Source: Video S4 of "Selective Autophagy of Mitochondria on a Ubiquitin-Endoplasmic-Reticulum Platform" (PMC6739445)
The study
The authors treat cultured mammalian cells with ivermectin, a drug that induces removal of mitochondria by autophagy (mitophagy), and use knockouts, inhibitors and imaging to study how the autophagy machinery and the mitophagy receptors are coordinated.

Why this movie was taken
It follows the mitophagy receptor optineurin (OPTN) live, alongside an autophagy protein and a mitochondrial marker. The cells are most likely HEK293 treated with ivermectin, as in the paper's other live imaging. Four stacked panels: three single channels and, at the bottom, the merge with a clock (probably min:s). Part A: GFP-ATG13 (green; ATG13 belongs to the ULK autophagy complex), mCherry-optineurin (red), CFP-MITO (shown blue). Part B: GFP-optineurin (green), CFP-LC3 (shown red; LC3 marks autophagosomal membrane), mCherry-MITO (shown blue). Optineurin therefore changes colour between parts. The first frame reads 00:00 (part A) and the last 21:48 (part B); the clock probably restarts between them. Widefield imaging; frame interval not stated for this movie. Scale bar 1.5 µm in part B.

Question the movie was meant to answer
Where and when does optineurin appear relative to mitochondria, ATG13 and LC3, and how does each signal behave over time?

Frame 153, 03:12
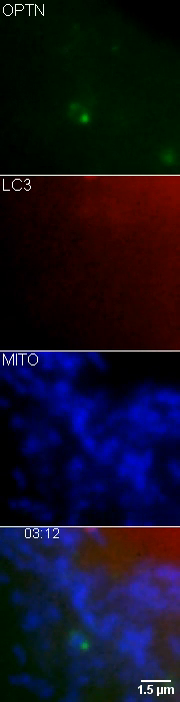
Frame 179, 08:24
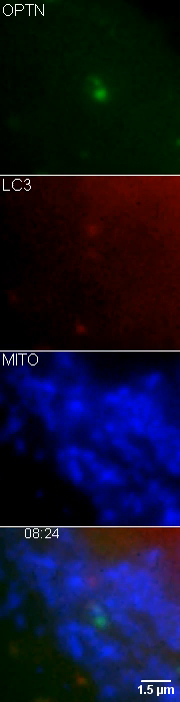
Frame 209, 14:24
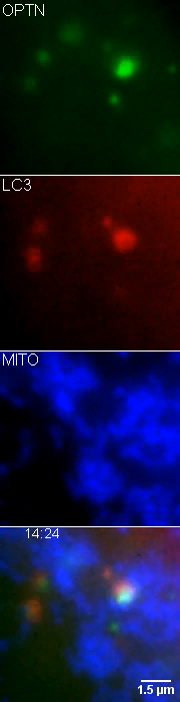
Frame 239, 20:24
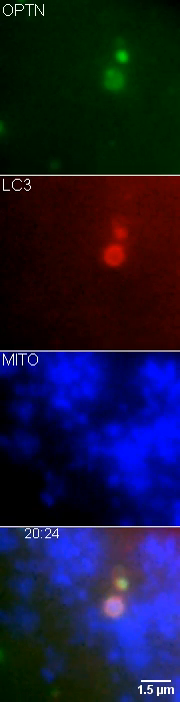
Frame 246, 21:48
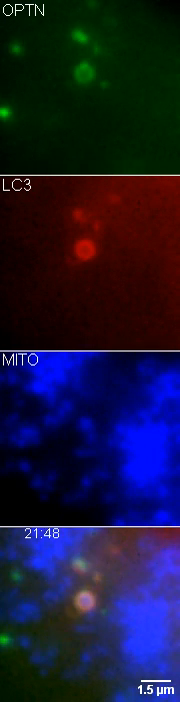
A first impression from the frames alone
LC3 membrane avoids the densest optineurin, which may spread onto the coat and then partly leave as a separate body. Seen: at 10:48 LC3's arc follows optineurin's weaker curved patch, and at 12:12 the LC3-positive region lies beside, not on, the bright optineurin focus. Optineurin then forms a thick ring at 13:24-13:36. At 15:12 optineurin on the ring drops sharply while a bright optineurin body appears next to it. Known: optineurin can form condensates on mitochondria in Parkin mitophagy. Inference: the focus may be a receptor-rich condensate that supplies the coat and is later expelled as excess. A receptor-dense region without early membrane is unexpected if local receptor density sets where LC3 starts. Continuity between focus and body is not shown.

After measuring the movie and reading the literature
Autophagy membrane starts away from densest optineurin
In one filmed event, the autophagy membrane marker LC3 first appears on a mitochondrial fragment thinly coated with optineurin, about 0.7 micrometres from a much brighter optineurin clump, and stays off that clump for more than three minutes.

What came out against the finding first. The separation is one event. Three other tracked LC3/optineurin bodies in part B do not show it (0 of 3), although they were already LC3-positive when tracked and may be one object. None of the three other movies opened images optineurin. Expulsion is not shown. And the focus is not dimmer in the mitochondrial channel than its surroundings, so my first description of it as free of a mitochondrion was too strong.

What is seen. From about 03:12 a bright optineurin focus travels with a fainter optineurin patch. The mitochondrial signal is higher at the fragment side than at the focus in 15 of 17 frames, peaking about 0.6 um away on an axis drawn without LC3. LC3 becomes detectable at about 07:36 on the fragment, mostly at or beyond its far side. In 17 of 17 frames up to 11:00 LC3 at the focus is below three times noise while optineurin there is more than twice that under LC3. Average registration error on other bodies is about 1 pixel; the separation rotates and does not follow velocity. This half of the finding holds in this event.

What is uncertain. LC3 reaches the optineurin cap at about 12:48 and optineurin then forms a ring and thick crescents, so spreading is plausible. From 14:00 to 15:00 all is a compact blob, and at 14:48 optineurin is defocused while LC3 is sharp. The drop at 15:12 coincides with that change of view; fitted ring optineurin is no lower than at 12:24-12:48, although simple aperture sums do fall. The body beside the ring may be the same focus or a new arrival; it later gains LC3, which does not suggest disposal.

Known work. The paper reports optineurin preceding LC3 by almost 10 min, and Fig S4B shows the two side by side without comment; Figs 5D and S5A show patchy optineurin but no LC3. PMC11574277 reports optineurin enriched under LC3 membrane in Parkin mitophagy. What is left as new is the reverse arrangement at LC3 onset in one ivermectin event with tagged proteins. Cause and mechanism are untested: receptor density, condensation and docking are all inference.

Decisive test: 3D imaging of tagged endogenous optineurin, LC3 and an outer-membrane marker over many events, scoring the distance from brightest optineurin to first LC3, with photoconversion of the focus.

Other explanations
1. Condensate that supplies the coat and is expelled as excess (first reader). For: ring/crescent at 202-206; OPTN within 22 px rises from 48k at 199 to 60-72k at 206-212. Against: fitted ring OPTN does not drop, blob frames are confounded by overlap and defocus, the body later gains LC3. Spreading 0.35; expulsion 0.1.
2. Coincidental neighbour: another fragment or aggregate carrying OPTN. For: focus MITO is at the level of its surroundings; 49% of 80 non-independent detections of other OPTN bodies have LC3 <8. Against: it stays attached for about 9 min. 0.3.
3. Channel lag or misregistration. Against: rotating offset, no velocity relation, about 1 px average error elsewhere; other bodies overlap. 0.05.
4. LC3 on the focus too weak or out of focus. Mean LC3 there is about 3% of its peak where OPTN is about 4 times brighter, but CFP-LC3 is dim and there is no z-stack. 0.1.
5. Body at 15:12 arrived from elsewhere. Other OPTN bodies are nearby. 0.3.

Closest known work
Nearest: PMC11574277 (opened): OPTN forms liquid-like sheets on mitochondria in Parkin mitophagy, enriched under LC3 membrane and reduced on the LC3-negative side. Same: OPTN redistributes as membrane grows, a wetting model. New here, in one event: the densest OPTN is LC3-negative at first.
PMC7480101 (opened): OPTN/NDP52 concentrated on mitochondria close to LC3B; engineered OPTN foci take up ATG8s. Opposite arrangement.
PMC10907724 (opened): OPTN at mitochondria/autophagosome contact sites.
PMC13042857 (opened): LC3 co-partitions into OPTN/polyubiquitin condensates; cellular OPTN foci LC3-positive. Matches the 3 other bodies here, not the early focus.
PMC13648377 (opened): OPTN-positive mitochondria in neurons can be LC3B-negative or carry a small LC3 spot. Same: OPTN without LC3; differs: whole events.
PMC8143212 (opened): same laboratory's ATG13 model; no optineurin spatial data in passages returned.
PMC6345886 (abstract only): Atg8s recruit OPTN to growing phagophores.
PMC7782522 (abstract only): autophagosomes form on p62 gels.

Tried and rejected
Channel lag and misregistration as cause: not supported. 'The focus contains no mitochondrion', stated in my first version: narrowed, because focus MITO is not below its surroundings. Repeat in other part B bodies: 0 of 3. Expulsion: not shown; apertures vary with focus and neighbours, fitted ring OPTN does not fall. Lasting anticorrelation round the ring: not found. LC3 positions before frame 171 are noise. Fits at 216-219 and after 222 have rms 8.9 or more (10.3 at 216) and carry little weight; the ring comparison rests on 199-201 against 213 mainly. The 'LC3 along axis >0' count is biased by the search region and not used. Not run, because they need new experiments: z-stack, photoconversion, FRAP, ER marker.

